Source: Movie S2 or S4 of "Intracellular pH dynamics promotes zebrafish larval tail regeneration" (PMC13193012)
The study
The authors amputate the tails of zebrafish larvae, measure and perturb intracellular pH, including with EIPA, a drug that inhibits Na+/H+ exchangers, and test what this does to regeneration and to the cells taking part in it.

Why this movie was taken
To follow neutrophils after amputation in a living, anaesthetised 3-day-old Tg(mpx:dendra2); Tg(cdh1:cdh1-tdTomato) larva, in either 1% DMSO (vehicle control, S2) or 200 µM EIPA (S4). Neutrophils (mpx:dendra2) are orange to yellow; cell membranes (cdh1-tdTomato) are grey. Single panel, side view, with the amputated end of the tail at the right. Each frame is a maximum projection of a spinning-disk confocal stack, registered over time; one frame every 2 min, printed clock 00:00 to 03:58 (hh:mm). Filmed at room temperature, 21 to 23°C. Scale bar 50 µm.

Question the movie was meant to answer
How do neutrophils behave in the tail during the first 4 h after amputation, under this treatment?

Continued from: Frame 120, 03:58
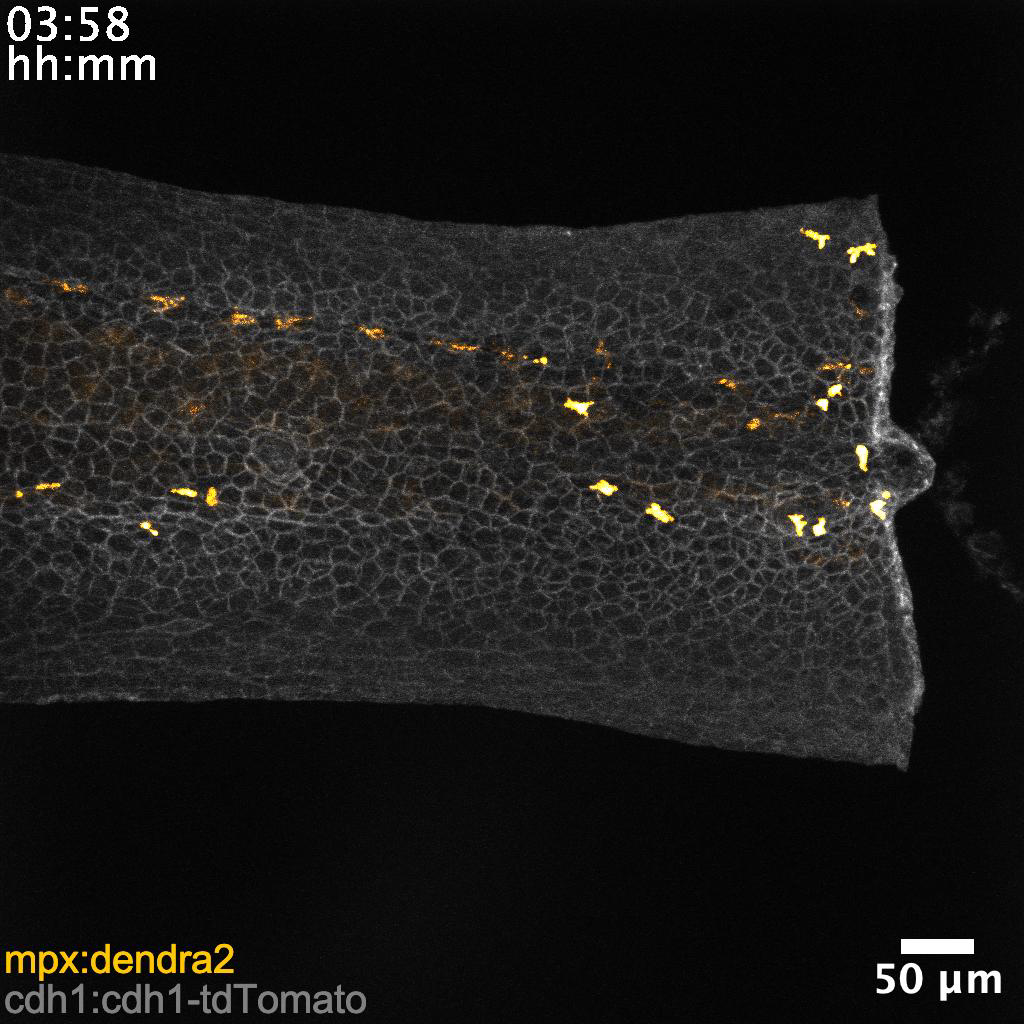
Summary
A cut tail recruits neutrophils through damage cues, and the cdh1-rich epidermis bunches along the wound. At 00:00 most mpx:dendra2 cells lie along the ventral axis, with about four already near the cut. By 00:12 a loose ventral file crawls woundward, its leader at about 6 µm/min, and by 00:32 six or seven cells cluster at the edge around a small round body that keeps its place there throughout. From 00:44 departures accompany arrivals. Cells scatter around 01:12, gather at the axial bulge by 01:52, regroup at 02:32, disperse by 02:48, return by 03:22 and disperse again by 03:52. Some retreats reverse; others, such as the axial run after 03:36, continue to near the end. About six or seven cells remain within 50 µm of the cut at 03:58. Competing chemoattraction, neutrophil-to-neutrophil signals and desensitisation could explain this turnover, but no molecular cue is visible. The wound edge shortens early, then relaxes; the epidermis shows no clear closure.

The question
The movie partly answers it. In this larva neutrophils arrive quickly, mostly from the ventral axis (00:00-00:32), then patrol, leave and return. The number near the wound is highest at about 01:00-02:05 and lower, but fluctuating, afterwards. Moving cells keep crawling at about 5-7 µm/min to the end, but in the distal tail the share of nearly still cells rises from about a tenth in the first 80 min's first half to over a quarter after 02:40. Some rear cells barely advance. Two companion movies help. The same tail, apparently, filmed uncut has neutrophils crawling at roughly half this pace, so wounding probably speeds them. In the other amputated larva, cells move more slowly and none settles at the cut until about 00:55. File order suggests that this movie is the vehicle and that one EIPA, which would fit slowed recruitment, but the labels do not prove it. There is one larva of each, and the starting positions differ. Crowding and changes in imaged depth also leave some identities uncertain.

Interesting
1. Neutrophils repeatedly gather and disperse. Other work saw such transient clusters in 14% of wounded larvae (PMC8298094), and Cxcr1 desensitisation with Cxcr2-driven exploration can limit clustering (PMC6856356). Chance in a small population could also do it. The changes are clear; any rhythm is doubtful. Tracking many larvae with and without LTB4-receptor or Cxcr2 inhibition would test it, and a death marker would show what the fixed round body is.

2. A cdh1-lined axial bulge appears by 01:00 and persists as a knob, which neutrophils enter and leave. It is probably a bead of extruded notochord (PMC6167316) that epidermis covers, and may be a local cue source. Its persistence is clear, its contents a guess, and the other cut larva shows no comparable knob. Notochord and basal-epidermal reporters with an H2O2 sensor, or cuts sparing the notochord, would test this.

3. The wound edge contracts by about 15-20% by 00:24, then regains roughly its starting length by 02:52 without visible closure. The other cut larva contracts and relaxes too, so this is not peculiar to one animal. Early actomyosin contraction may relax before regeneration begins. I am moderately sure of the length change, less of its cause, because the stump may tilt. Myosin reporters, laser ablation of the edge and three-dimensional length measurements would separate these.

